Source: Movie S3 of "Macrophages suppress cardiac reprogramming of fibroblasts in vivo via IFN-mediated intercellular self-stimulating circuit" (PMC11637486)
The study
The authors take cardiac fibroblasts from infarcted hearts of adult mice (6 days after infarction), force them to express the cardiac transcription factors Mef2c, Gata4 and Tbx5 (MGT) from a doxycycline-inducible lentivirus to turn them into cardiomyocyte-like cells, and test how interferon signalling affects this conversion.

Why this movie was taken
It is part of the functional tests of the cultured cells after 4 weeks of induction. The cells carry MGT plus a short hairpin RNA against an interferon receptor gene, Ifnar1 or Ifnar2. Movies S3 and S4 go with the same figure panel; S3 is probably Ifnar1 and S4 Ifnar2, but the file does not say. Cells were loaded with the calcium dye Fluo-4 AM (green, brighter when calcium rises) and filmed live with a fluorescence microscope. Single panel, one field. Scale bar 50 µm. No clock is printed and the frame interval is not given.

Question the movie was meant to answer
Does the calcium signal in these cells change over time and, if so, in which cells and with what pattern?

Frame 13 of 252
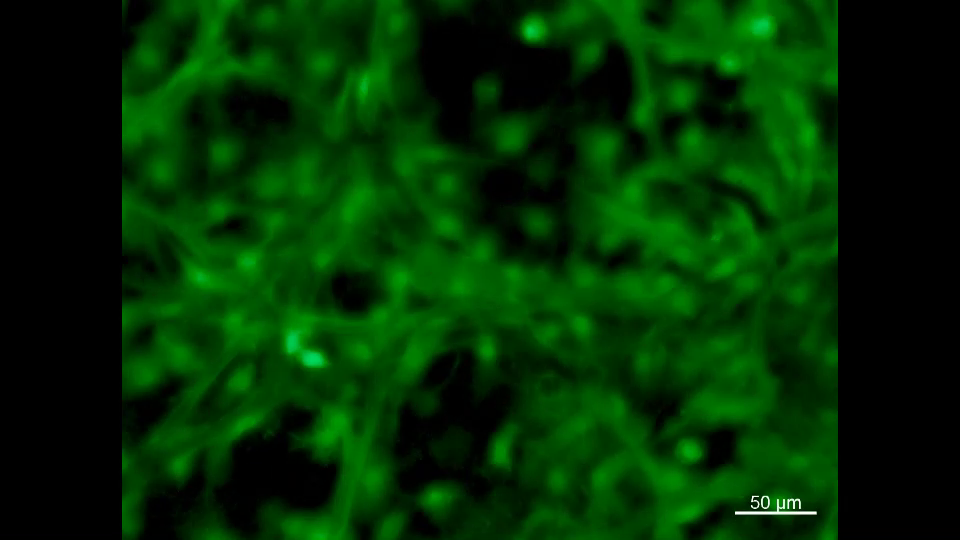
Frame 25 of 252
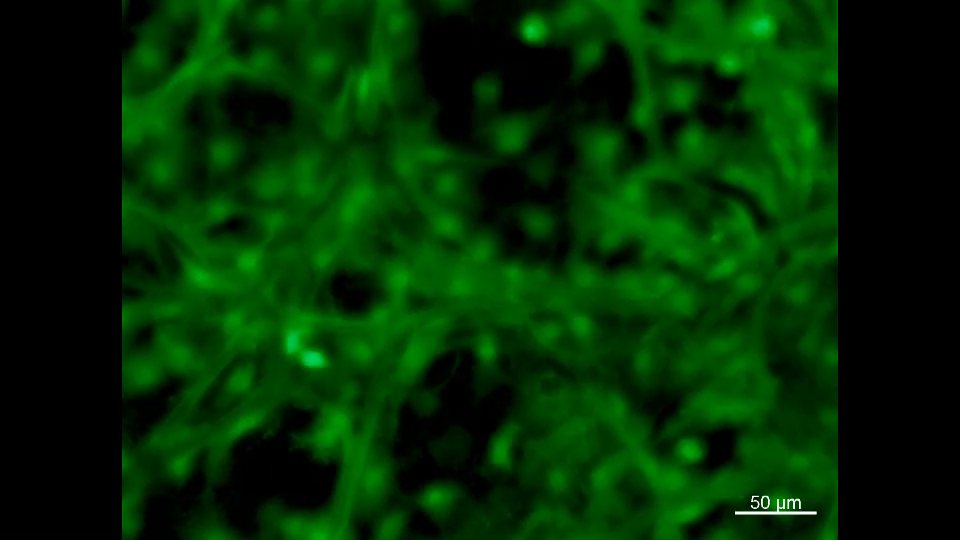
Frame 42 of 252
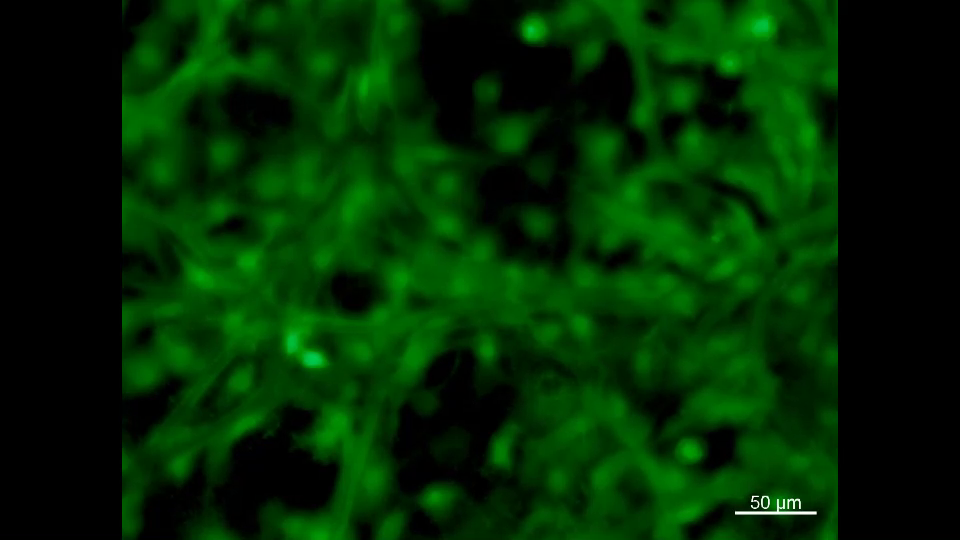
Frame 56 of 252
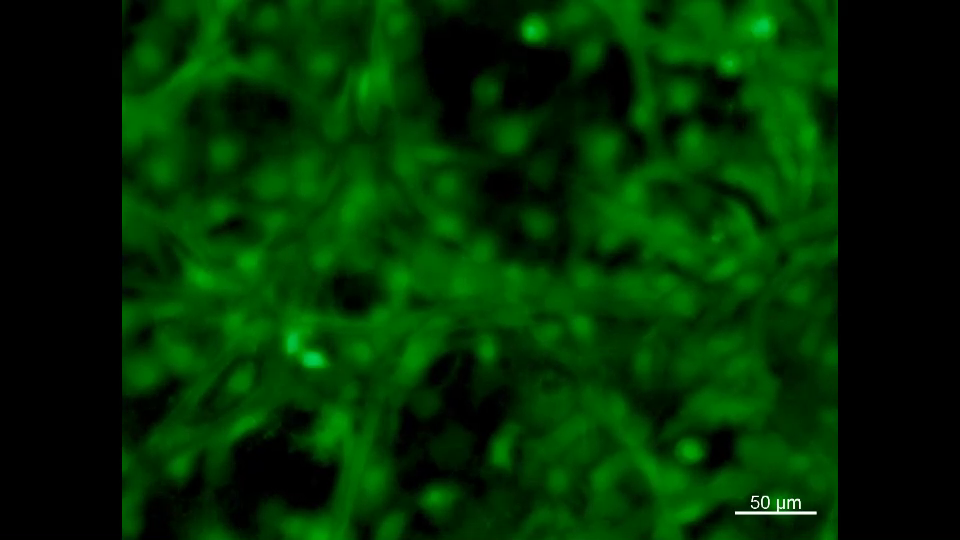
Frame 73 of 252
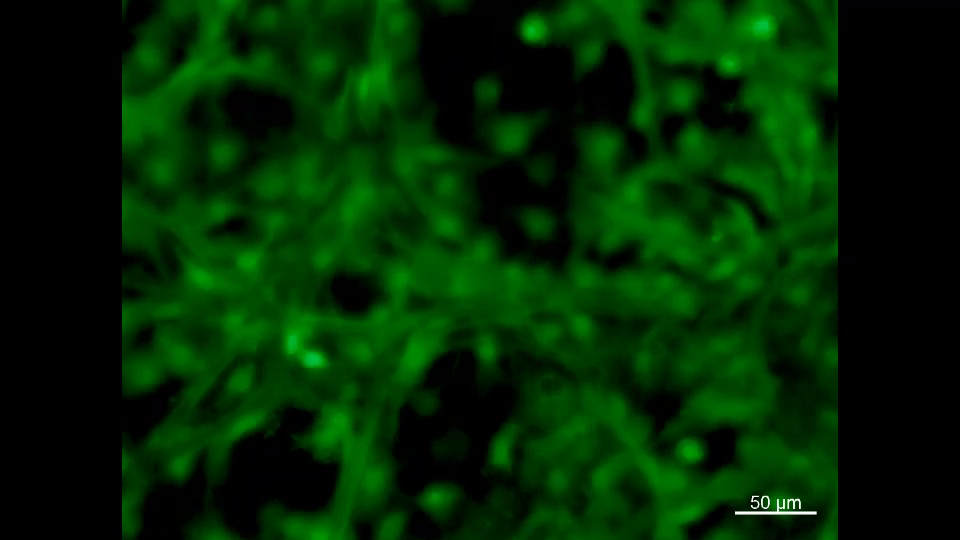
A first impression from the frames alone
Separate oscillators slow down over the same recording, and the spindle cell's interval lengthens step by step. Onsets tracked in the notes for the spindle cell are frames 13, 37, 67, 97, 133 and 175. The intervals are 24, 30, 30, 36 and 42 frames and never shorten, while its events also get weaker. The marginal strap goes from 18-frame spacing (31, 49, 67, 85) to 24-30 frames (157, 187, 211). The narrow strap fires at 25, 55 and 85 and then stops. The cell above the cleft ends with intervals of 18, 24 and 30 frames. These cells do not share phase, so a parallel slowing suggests a common influence on independent oscillators. Candidates are light dose, dye oxidation products, cooling on the stage, or depletion of store or entry calcium. Dye bleaching alone could hide weak events but should not lengthen the intervals between visible ones. Each onset is uncertain by about one camera image (6 frames), the last two spindle events are faint, and beats between images would be missed, so the trend is suggestive only.

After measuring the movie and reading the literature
Calcium flashing slows in some filmed cells
In one film of mouse heart fibroblasts being turned into heart muscle-like cells, two cells clearly (and a third at the borderline) flash with calcium less and less often as filming goes on, while a fourth keeps its rhythm; the cause was not tested, and filming conditions are the likeliest guess.

The tests that would show why the flashing slows (a dark pause, a second light dose, a dye-free recording, a known bath and clock) cannot be run on these files, and the only other calcium movie does not support a general rundown: S4 has 10 early and 7 late events (p=0.81) at ten sites, and just three sites with two intervals each. What follows concerns one field.

Movie S3 holds 42 camera images, each shown for six frames. After correcting gain and offset, I accepted an event only if it exceeded nearly all quiet patches of the same image. Nine sites flash; four do so at least five times. Of these four, two slow significantly by themselves. The spindle cell's events fall exactly where the first reader put them, at intervals of 24, 30, 30, 36 and 42 frames (p=0.018), shrinking from 12 to under 3 grey levels. The right strap goes from 18 frames to 24-30 (p=0.004). A fifth cell, not listed, is borderline (p=0.050; 0.08 if a faint bump counts). The cell above the cleft has no significant trend (p=0.32), although its events shrink about ten-fold. The narrow strap beats three times at equal spacing and stops: silencing, not slowing.

Shuffling intervals within the four cells gives joint p about 5e-5. It holds without the strap (0.0014), only modestly without both strap and fifth cell (0.025), and under timing jitter. Late events are fewer at seven of nine sites.

Two limits remain. Artificial events at quarter size were found in every tested late image for three cells but in 15/17 for the fifth and 4/6 for the strap, so some faint beats there may be missed. The strap's slow rise and abrupt fall suggest stroboscopic sampling, so its true rate is uncertain. Separate phase is not fully shown: strap and fifth cell coincide four times running.

Transmitted-light movies S1 and S2 show no slowing at five sites, but differ in field and have no clock.

The paper reports only 'periodic' oscillation and one minimum/maximum image pair per knockdown; the supplement, including Fig. S2, holds no calcium recording. Methods mention dye loading, a room-temperature step and one PBS wash. Dye impairment of heart cells is known (PMC10659987).

Conclusion: the slowing is seen in two, perhaps three, of four testable cells. A common influence is inferred; recording conditions are its likeliest source, untested. The message is practical: a frequency read from this film depends on when it is read.

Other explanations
1. Independent cell-by-cell drift or bursts ending, with no common influence (20%). For: 1 of 4 cells does not slow, the narrow strap stops without slowing, S4 shows no rundown. Against: joint p about 5e-5 and fewer events in 7 of 9 sites; but the sites share one field.
2. Aliasing or undersampling (10%). For: about one image per event, camera interval unknown; the strap rises slowly and drops abruptly in 9 of 11 events, opposite to the spindle, narrow and fifth cells, so its apparent slowing could even be a speeding-up. Against: trend survives without the strap (p=0.0014), and without strap and fifth cell at p=0.025.
3. Bleaching or compression hiding late events (10%). For: late events are small; sensitivity at 25% size was only 4/6 in the strap and 15/17 in the fifth cell; a 0.96-level bump at 145 was under threshold. Against: 21/21, 15/15 and 7/7 in narrow, spindle and cleft cells; the strap's intervals lengthen while events are still 8-12 levels.
4. Chance and post hoc choice of cells (5%). For: 4 to 10 intervals per cell, 6-frame steps. Against: every cell with at least 5 events was included; jitter test holds.
5. Effect of interferon-receptor knockdown: no shNT calcium movie exists, so untested and unsupported.

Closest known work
Nearest opened: PMC10659987: Fluo-4 and other chemical calcium dyes impair cardiomyocyte contraction dose-dependently, even without excitation light, and it cites dye inhibition of Na/K-ATPase. Same: recording dye perturbs heart cells. Differs: contraction, not interval lengthening within a recording. Left as new: only a small case, 2 clear (3 with a borderline one) of 4 testable reprogrammed cells in one film, cause untested.
PMC9332902 (opened): organic calcium/voltage dyes described as phototoxic and unsuitable for long recordings of iPSC-cardiomyocytes; no within-recording slowing in the passages read.
PMC7646077 (opened): calcium oscillation frequency in cardiac stem cells falls about 60% over four weeks of differentiation; weeks, not one recording.
PMC7953844 (opened): related MICF-derived iCMs show spontaneous Fluo-4 oscillation; no interval analysis in the passages read.
PMC8718804 and PMC5059139 (abstracts only): blue-light effects on cell motility; asynchronous calcium oscillations in the embryonic cardiac crescent.

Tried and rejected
Frame blending between held images: holds are flat. Display brightness jumps as source of events: surround traces show none, and the fifth cell beats edge-matched controls. Missed late events: injection test, not fully excluded for strap and fifth cell. Whole-field synchrony: p=0.09. S4 rundown: an earlier blob count (8/7/5, 6/5/3, 5/4/3 by thirds) looked like a weak fall, but the site count is 10 vs 7, p=0.81, so that support is withdrawn. S3 automatic blob counts (34/9/6, 27/9/3, 21/6/2) fall too, but early ones include display artefacts at black edges, so they are not relied on. First S1/S2 component was slow drift, replaced by high-pass motion. Ten literature searches gave no direct report of within-recording slowing in reprogrammed cells.

